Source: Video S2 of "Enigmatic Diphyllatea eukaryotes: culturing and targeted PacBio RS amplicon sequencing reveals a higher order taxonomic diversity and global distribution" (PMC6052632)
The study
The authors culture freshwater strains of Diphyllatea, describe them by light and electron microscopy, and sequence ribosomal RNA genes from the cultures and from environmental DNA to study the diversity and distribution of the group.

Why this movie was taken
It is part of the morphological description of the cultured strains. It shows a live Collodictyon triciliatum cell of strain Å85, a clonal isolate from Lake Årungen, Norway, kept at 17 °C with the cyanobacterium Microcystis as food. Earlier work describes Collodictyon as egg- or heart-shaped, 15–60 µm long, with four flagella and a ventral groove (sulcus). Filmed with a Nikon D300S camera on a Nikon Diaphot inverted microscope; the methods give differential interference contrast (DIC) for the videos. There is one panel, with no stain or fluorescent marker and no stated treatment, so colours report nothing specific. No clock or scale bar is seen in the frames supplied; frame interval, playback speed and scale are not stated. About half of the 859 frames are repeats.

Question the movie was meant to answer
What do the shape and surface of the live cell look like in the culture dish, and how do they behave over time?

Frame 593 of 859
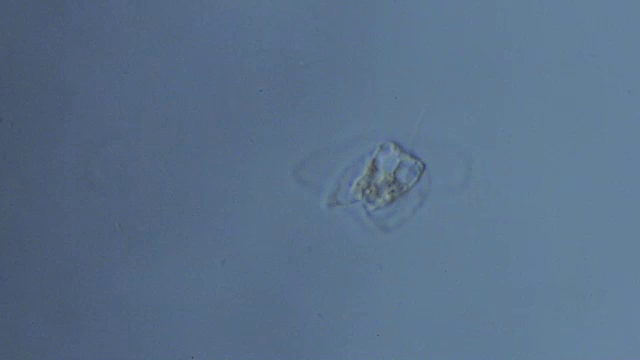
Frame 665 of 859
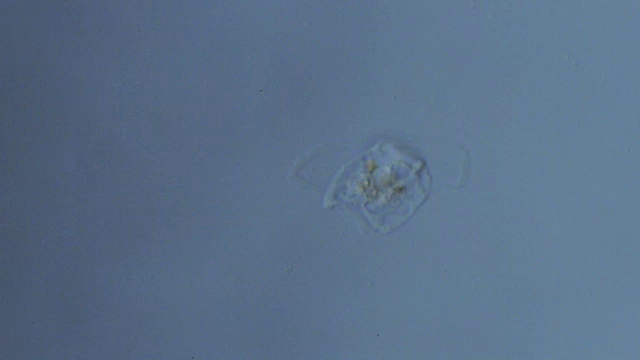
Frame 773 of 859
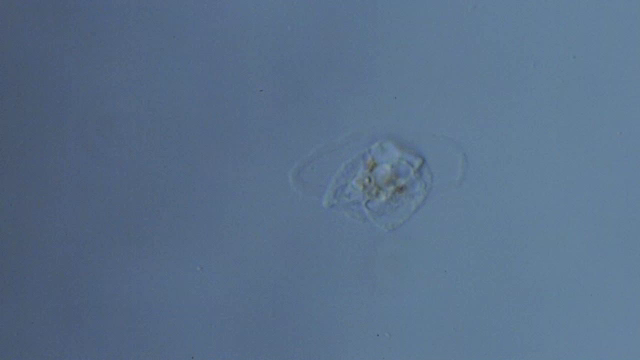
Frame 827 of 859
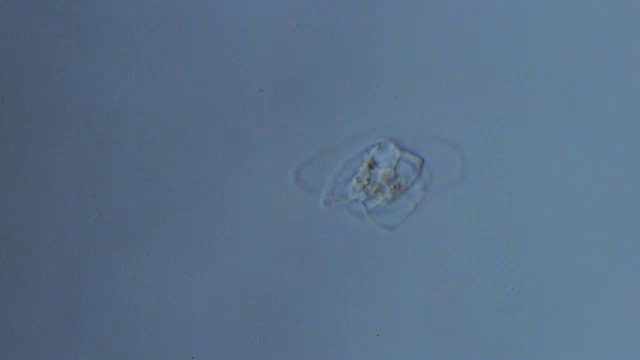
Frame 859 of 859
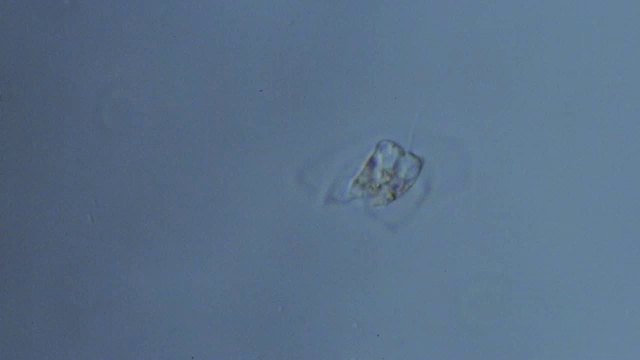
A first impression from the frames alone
The veil retracts unevenly, with a scalloped edge, while its neighbours stay fixed. Seen: the veil's edge goes from nearly straight to ragged and scalloped (687-736), then shrinks to a small flap (760-827). Through most of this the lobe margin and central granules stay sharp and in place, so focus alone is a poor explanation. Inference: scallops suggest local holding points that release one by one, or contraction of separate patches, rather than smooth resorption. This is the best directly recorded active change of the surface, and it is confined to one small part of the margin.

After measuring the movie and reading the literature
A clinging cell pulls in its veil lopsidedly
In one filmed cell, a single-celled flagellate clinging to its dish drew a thin sheet of cytoplasm back mainly from one side, leaving a shallowly wavy edge, but the movie cannot show whether it let go of separate anchor points.

What cannot be tested comes first: there is one clinging cell and one event, with no marker for adhesion or actin, no fixed focus, no clock and no scale. The cause of the uneven edge therefore stays open.

The cell clings to the dish and, in the notch between its pointed rim tip and its lower lobe, spreads a thin sheet. It is not seen at 455-479, is faint by 589-597 and full by 605-625, though focus lies elsewhere in between. From about 690 to 810 the sheet is withdrawn. On the lobe side two traces put the loss at about 10-12 pixels, while nearer the rim tip the edge hardly moves; kymographs show the same recession. Focus does not explain it: frames 625 and 813 match in the upper cell body (r=0.85) but the sheet is broad in the first and almost gone in the second. Neighbours are nearly still: shifts reach about 2 pixels over 641-809, and the lobe tip slides about 5 pixels sideways. One measurement disagrees: the threshold area falls from 575 to 242, then rises to 298 by 811.

The scallops are real but shallow. At 701-757 the edge has two convex corners with a bay less than 2 pixels deep, and roughness is only slightly higher than before. The raggedest frames, 657-691, coincide with falling image sharpness that recovers abruptly by 705, as video compression and refresh would give.

Did anchor points release one by one? Corners should stay put, then jump. There is one such jump, between 717 and 725, over much of the edge, but frame 721 is itself an outlier in frame-to-frame change, so the jump may be a video refresh. Otherwise the main corner drifts back gradually. A pause at 728-757 appears in one weak trace. A sheet held at both sides and shrinking toward the corner would suffice, but that too is inference. Folding out of plane is not fully excluded, although no hidden sheet appears when focus changes at 845-859.

The authors already report clinging by a cytoplasmic veil and pseudopodia and cite this movie; stills in Fig. 1c and 1h show irregular margins. They do not describe the withdrawal in the passages read. Video S1 shows swimming cells without a sheet. Inward arcs between adhesions are known in animal cells. What remains new is a small detail of a reported behaviour, seen once near the limit of resolution. Interference reflection imaging at fixed focus in several cells would settle the anchor question.

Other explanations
For what happened: (1) sheet folds or tilts out of plane, about 10%. For: the flap gains a brighter rim and darker interior at 789-813 (6). Against: after the later focus change, 845-859, no hidden sheet appears in the notch (2); the direction of that focus change is inferred. (2) Focus alone, about 3%: focus does shift before about 640 and after about 813 (7), but the sheet differs at matched focus (27). (3) Lobe slides over the sheet, about 2%: the lobe moves away from the notch (6, 27).
For why it is uneven: (4) local anchor points released one by one, about 20%. For: two convex corners with a bay (31), a step at 717-725 across u=28-44 (31), a pause at 728-757 in one trace (32). Against: the step falls on a probable video refresh (26); apart from it the main corner moves back gradually, +2.5 (725) to -4.0 (789) (31); kymograph ramps look near-straight (13, 18); the pausing trace is threshold-based, fits a line badly (residual 2.7 px) and its parallel lines are unusable (32). No retraction fibres seen, though resolution could miss them. (5) Separate contracting patches, about 10%: no test possible without internal markers. The rest, about 15%, is unknown.
(6) Compression explains some of the raggedness at 657-691 and possibly the step at 721 (26), not the area loss over 701-811.

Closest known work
Nearest: PMC6052632 (opened), the source, which names the clinging veil in this movie; left as new is only its lopsided withdrawal in one cell. PMC8391736 (opened, passages): mammalian cell edges form inward arcs between adhesions by a balance of line and surface tension; similar shape, but adhesion sites were controlled there and not here. PMC3086868 (opened, passages): adhesion and myosin set edge retraction and shape in keratocytes. PMC4910015 (opened, passages): edge retraction with retraction fibres in rounding HeLa cells; no fibres seen here. PMC12133344 (opened, passages): pseudopodia probably ancestral in CRuMs; no veil dynamics in the passages read. PMC10492846 (opened, passages): Mantamonas, plastic gliding relatives, some with two shallow concave posterior curves. PMC11603278 (opened): no match for veil, pseudopod or retract. PMC5043310 (opened): no match for lamellipod, retract or adhes. PMC3351787 could not be opened. Older Collodictyon descriptions (recalled, e.g. Klaveness 1995) were not available, so absence from print is untested.

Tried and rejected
Threshold edge tracing at 657-691 fails because the encoded image loses contrast; those values, including the false roughness peak of 4.5 px at 661, are not used (23, 26). Threshold area is reported but not relied on, since it rises late (26). Junction kymographs at 3 and 5 px from the lobe were dominated by the lobe margin; the 7 px one is only suggestive (32). Background-texture correlation to find keyframes was uninformative (23). An apparent outward move of the tip-side edge by about 5 px between 637 and 701 is probably a switch from the inner to the outer side of the bright halo (31); a true small extension there is not excluded. No micrometres or seconds are given: no scale or clock.

